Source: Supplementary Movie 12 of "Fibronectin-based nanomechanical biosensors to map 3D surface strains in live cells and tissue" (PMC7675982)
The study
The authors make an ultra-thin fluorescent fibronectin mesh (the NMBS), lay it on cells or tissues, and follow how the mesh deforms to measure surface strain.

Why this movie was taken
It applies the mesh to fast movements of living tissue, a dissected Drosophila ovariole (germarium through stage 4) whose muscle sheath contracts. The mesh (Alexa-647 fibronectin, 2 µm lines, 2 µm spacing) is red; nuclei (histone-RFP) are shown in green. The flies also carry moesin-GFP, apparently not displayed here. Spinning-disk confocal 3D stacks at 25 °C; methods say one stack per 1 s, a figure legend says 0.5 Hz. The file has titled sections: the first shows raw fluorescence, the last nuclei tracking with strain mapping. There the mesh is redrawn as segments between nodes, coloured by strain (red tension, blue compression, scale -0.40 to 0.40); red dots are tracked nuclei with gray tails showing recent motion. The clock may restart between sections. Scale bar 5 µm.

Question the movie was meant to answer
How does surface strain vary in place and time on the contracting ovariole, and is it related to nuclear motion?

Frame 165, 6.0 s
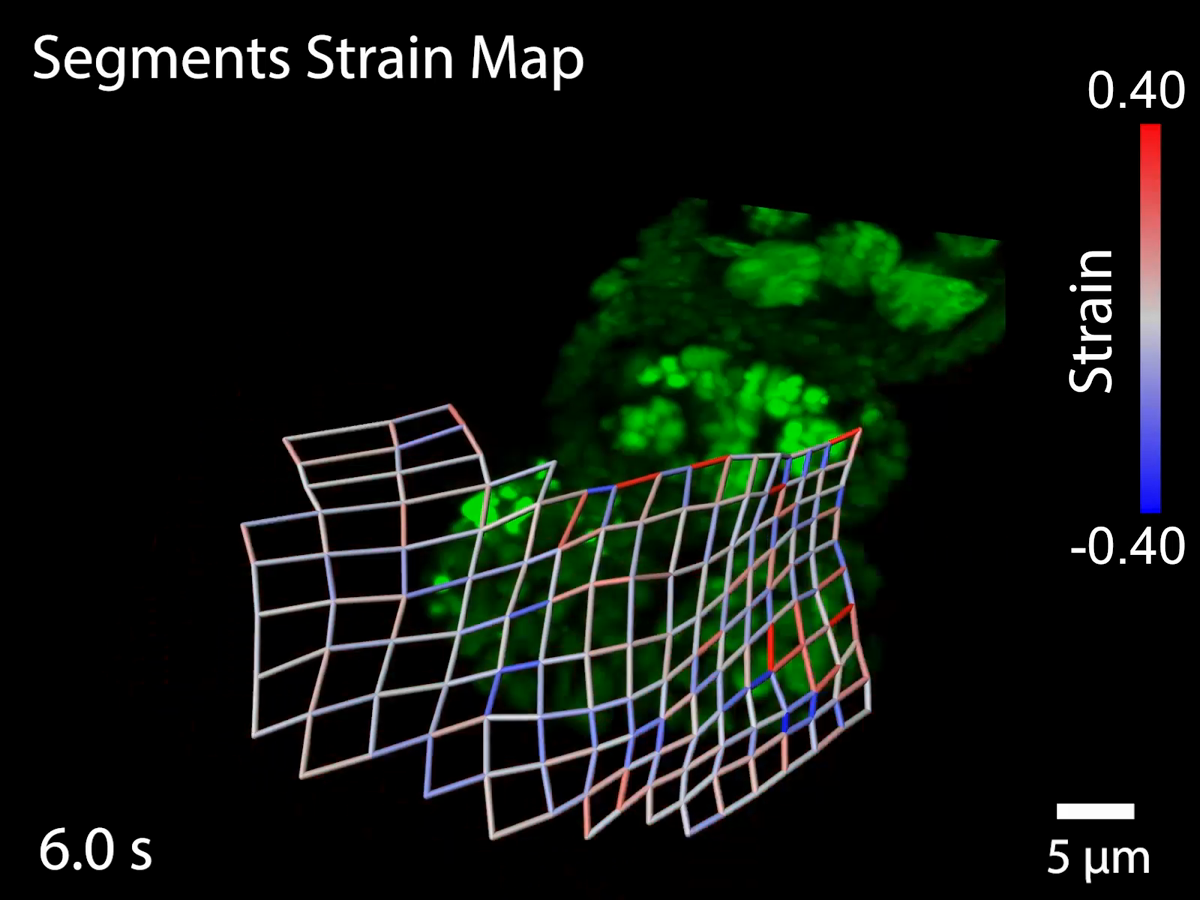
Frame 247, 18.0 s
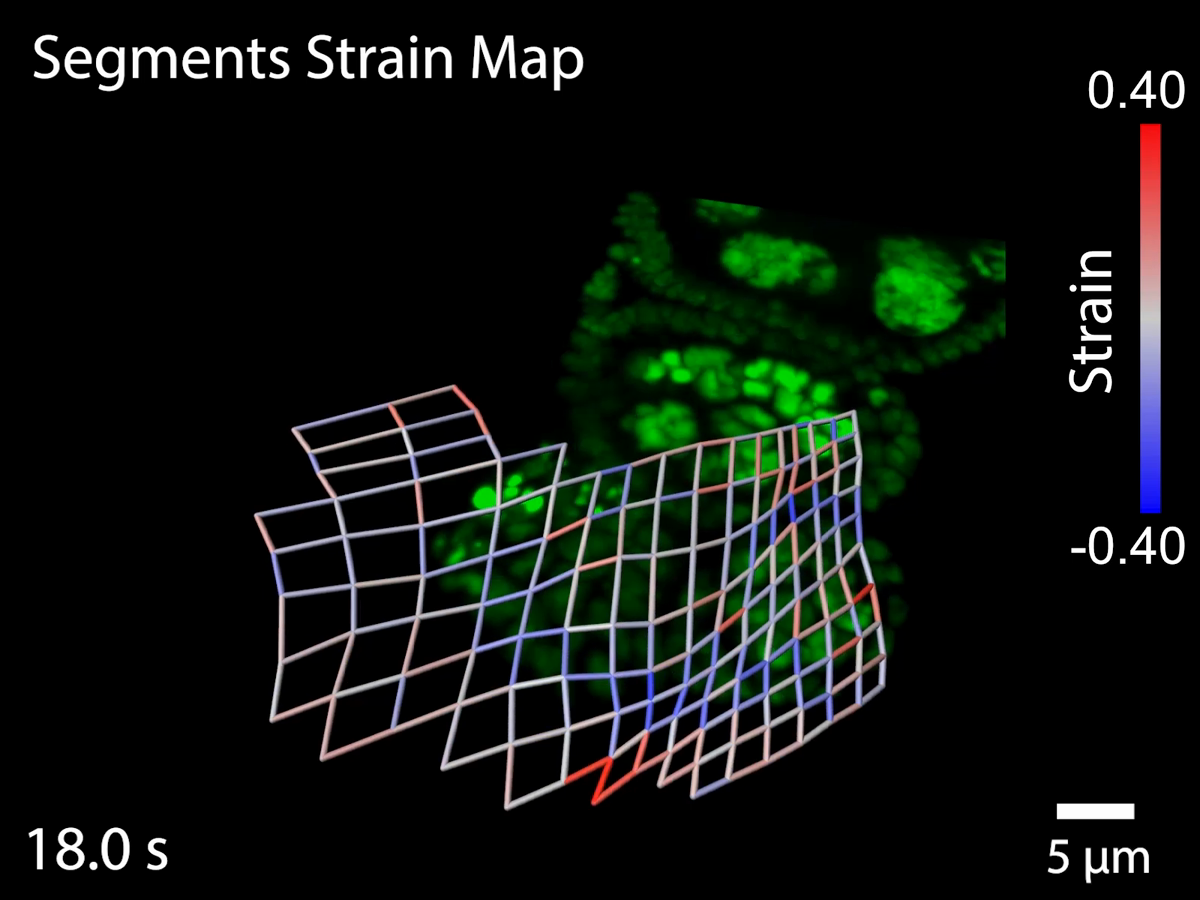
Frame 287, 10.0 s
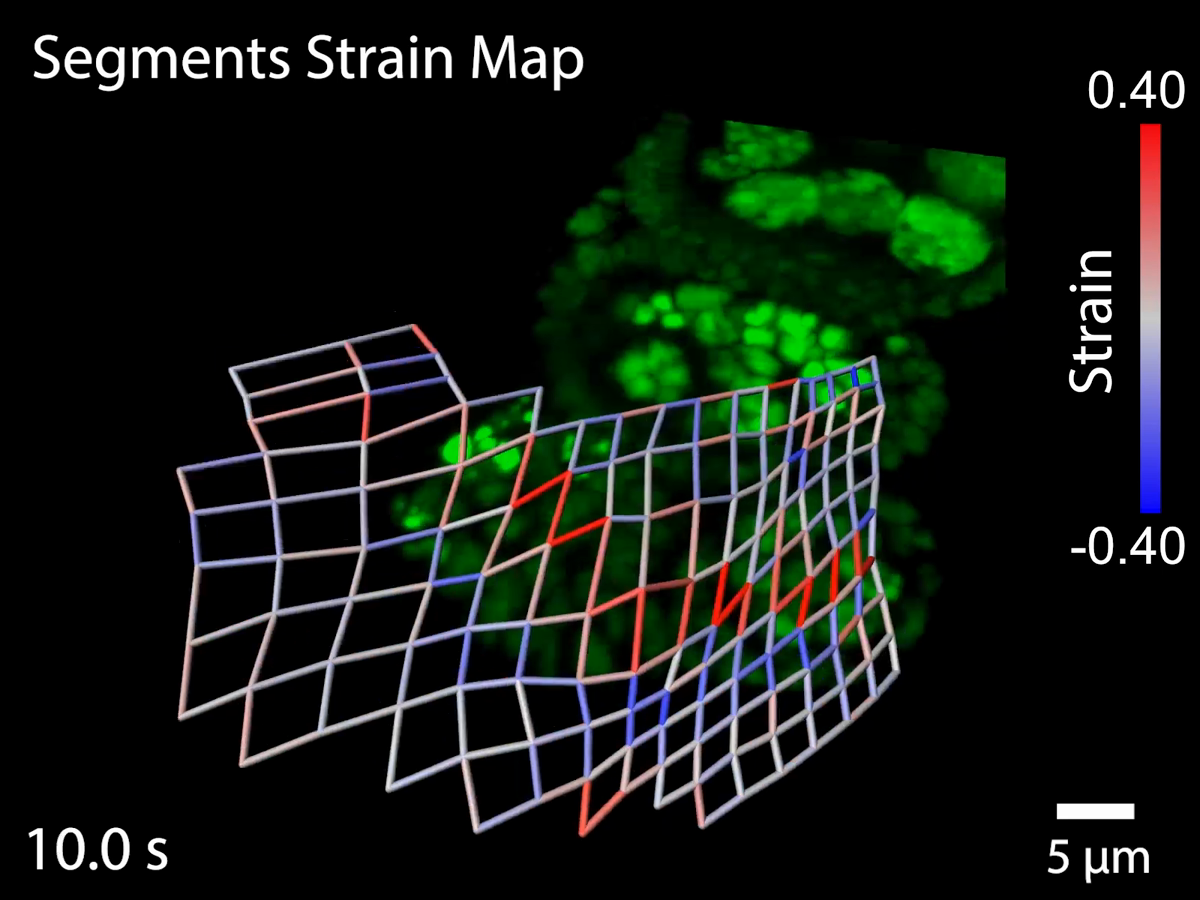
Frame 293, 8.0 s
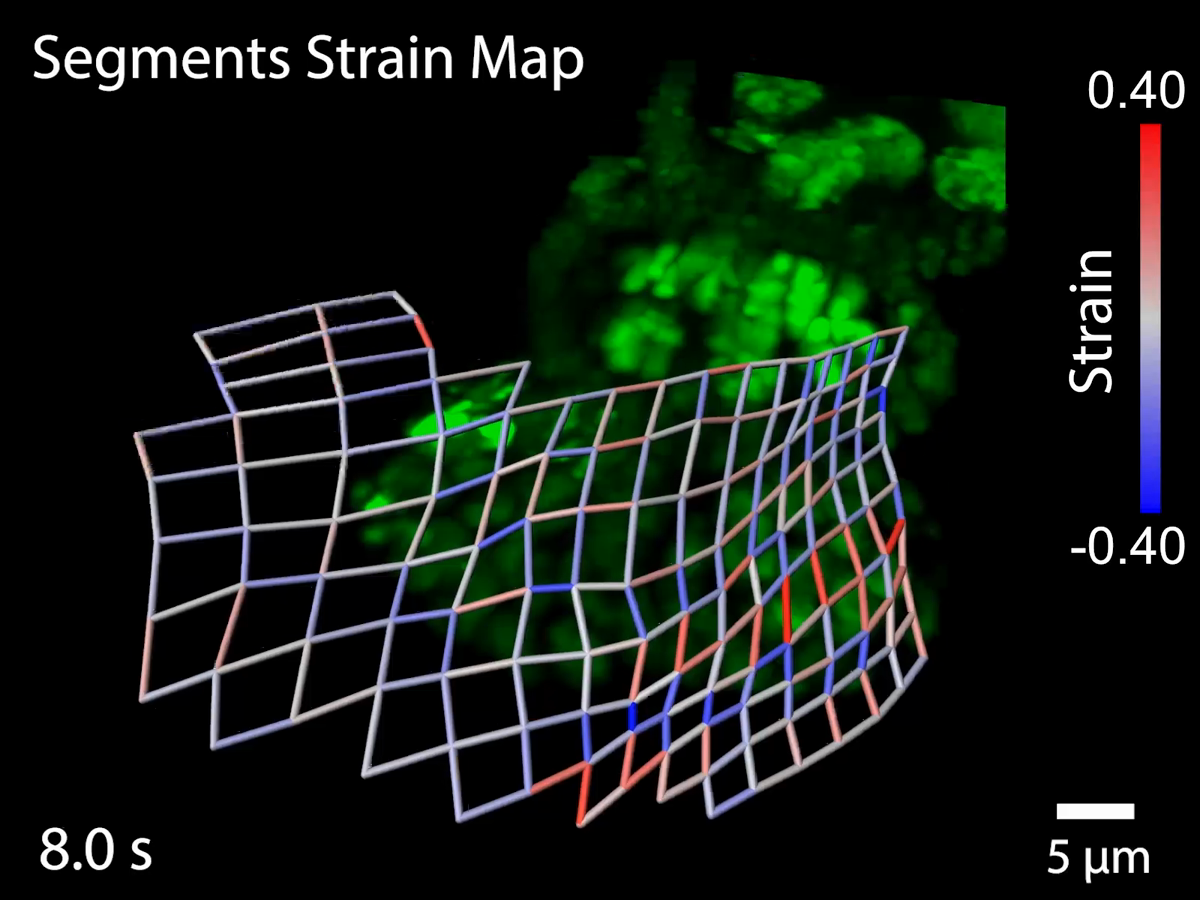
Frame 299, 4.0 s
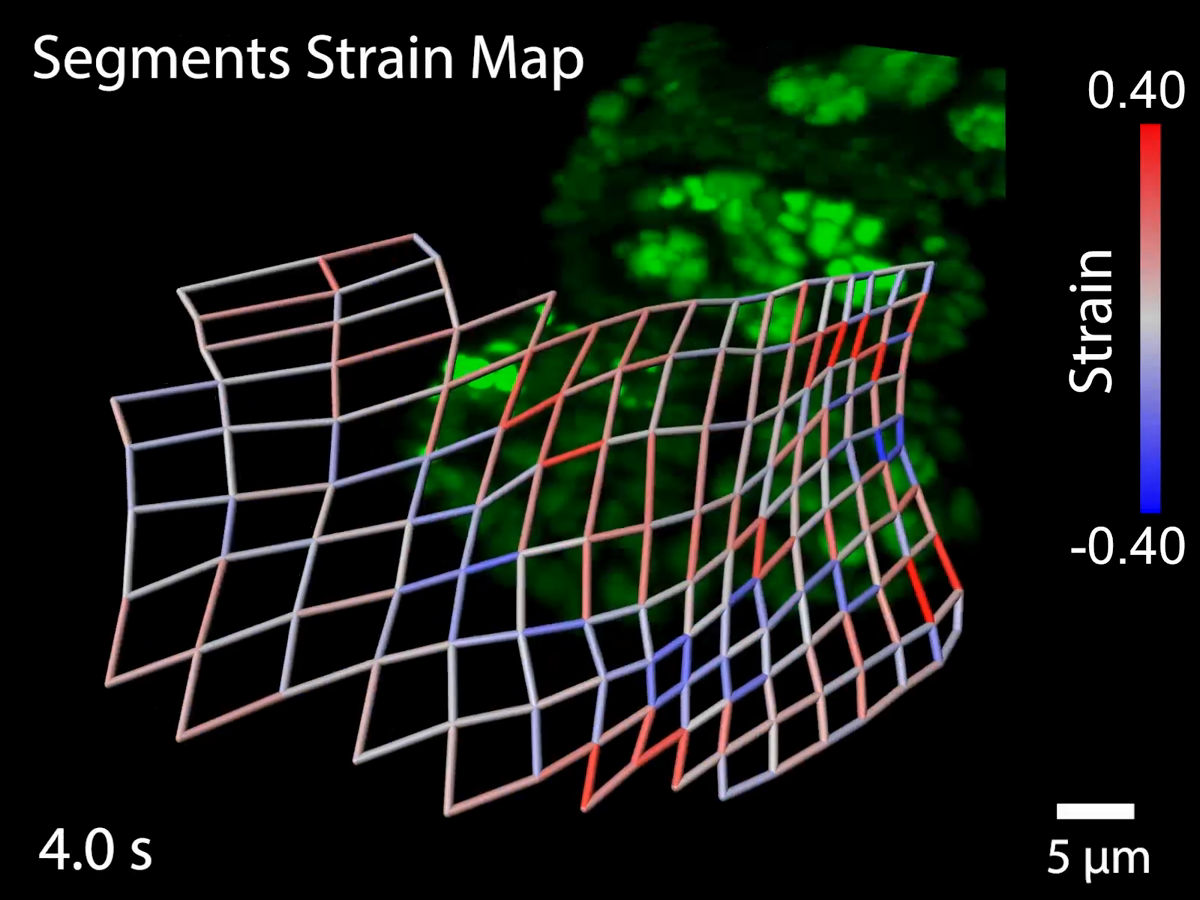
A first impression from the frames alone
Drawn-out chromatin at 12.0 s despite almost no net movement suggests a contraction faster than the sampling. Frames: at 12.0 s the younger cyst lies within about 0.3 µm of its 10.0 s position, yet its chromatin lobes are drawn out and a nurse-cell nucleus looks enlarged. At 10.0 and 16.0 s the same lobes are compact. The surface meanwhile switches from a tension band to a compression band. Established: chromatin would not stretch and recover in 2 s, and a stack collected while tissue moves is smeared. Inference: a twitch may begin and partly return between or within stacks, so the apparent stillness from 10.0 to 12.0 s and the tentative 6 s rhythm could be aliased. The smear itself may carry speed information that the tracks miss. It would also bias node positions, and therefore strain, in the smeared stacks (8.0 and 12.0 s).

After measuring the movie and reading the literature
Mid-scan twitches may create ovariole strain bands
In 3D movies of two twitching fly ovarioles the surface mesh is often recorded part contracted and part relaxed, and in one of them nuclei look stretched; movement during the slow collection of slices explains this best, though a real travelling contraction has not been ruled out.

The small muscles around a fly ovariole move the whole tissue, and this movie asks how its surface stretches as they do. The first reader noticed that at 12 s the germline nuclei look drawn out although they have hardly moved since 10 s. The raw slices that would show the cause are not available, so what follows separates what is seen from what is inferred.

The observation is real in this one ovariole. The lobed nucleus shifts about 0.27 µm, yet is 30% longer vertically, and the chamber loses vertical sharpness in 2 of 7 stacks, at 8 and 12 s. At 10, 16 and 18 s its pattern is nearly the same. Two renderings agree. Milder shear at 4, 6 and 14 s was not in the reader's account.

The mesh shows more. Between a contracted and a relaxed position, 3 of 5 testable stacks are mixtures: at 10 s the image-top has relaxed and the bottom has not, at 12 s the reverse, at 14 s the bottom strip alone is contracted. A second ovariole, Movie 13, repeats this in 8 of 17 stacks. The strong red or blue strain lies mostly where the two zones meet, about 30-43% of points there against 7-9% elsewhere, with little difference in unsplit stacks.

The best explanation is that the tissue switched state while slices were being collected. In a suitable scan order each stack ends as the next begins in 6 of 6 pairs in Movie 12 (6 of 7 with the unclear 4 s stack) and 15 of 16 in Movie 13. This is not proof, because a contraction wave that crosses the field in about one stack interval would look the same. Scanning is preferred because nearly every switch falls inside exactly one stack in both movies, and because it can smear nuclei. Against it, smear and mesh split coincide only at 12 s, the required scan directions are opposite in the two images, and a 3D plane test did not discriminate.

If scanning is the cause, the paper's tension and compression bands are partly seams of single stacks. Most peaks in its Supplementary Fig. 8d fall on split stacks. The passages I read do not discuss motion during a stack, and the strain plot runs 2 s earlier than the image labels.

The nearest paper opened, on ovary muscle movement, finds slow contractions and waves in both directions, which also suits the rival. Slow-scan distortion is a known kind of problem; what remains new is its likely role in these two strain maps.

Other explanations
1. Real travelling contraction (about 0.25, alone or as the main part). For: waves run both ways along isolated ovarioles (PMC1526757); it predicts the same chain. Against: transit would have to match the stack interval in both movies so that each front appears in one stack, and it does not by itself explain directional nuclear smear. The off-tissue mesh joins the split, which is weak evidence because it is attached to the moving mesh.
2. Real nuclear deformation or 3D rotation of the chamber (about 0.05 alone). Rotation may contribute to shear at 4, 6 and 14 s. It would not lower sharpness in one direction at 8 and 12 s only.
3. Rendering, focus or compression (about 0.03). Two renderings show the same shapes, a replay of 12 s gives the same fit, and 10 and 16 s are sharp.
4. Node-tracking error (about 0.02 as the main cause). Raw red mesh outside the drawn net also moves differently by place from 10 to 12 s; matches on the steep right side are noisy (cc down to 0.36). The Movie 13 test uses drawn mesh only.

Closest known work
Nearest opened: PMC1526757 (Middleton 2006). Same: spontaneous contraction of Drosophila ovarioles, with waves in both directions; isolated ovarioles 2.9 +/- 1.0 contractions/min. Differs: 2D video at 2 or 15 frames/s, no stacks, nuclei or strain. It finds virtually no energy above 1 Hz and checks frames/s sufficient, so it supports movement too fast for 0.5 Hz stacks, not very fast twitches; its waves also support the main rival.

Not opened, openings seen only: PMC13289718 (rolling-shutter distortion, in-plane), PMC13622644 (sequential z-stacks susceptible to movement in worms), PMC7318612 (z-motion in mice).

What is left as new: the split mesh stacks and their coincidence with strain bands in this data set.

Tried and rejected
Small-box affine fits jumped to neighbours and were dropped. Mesh block matching can alias and was replaced by dense flow; a periodic lattice can still mislead it, and the after-warp correlation of 0.98-1.00 does not exclude this. Merged thresholds at 16 and 18 s were dropped. The 3D plane test did not discriminate. The chain does not separate scanning from a travelling wave, so it is not used as proof. Movie 13 at 13 s looks about 0.6-0.8 contracted throughout straight after a relaxed 12 s stack, a switch between stacks that went against the chain. The reader's limit of strain bias to 8 and 12 s is not supported: the mesh splits at 10, 12 and 14 s, and 8 s is uniform also against the 6 s template. The 6 s rhythm was not testable.

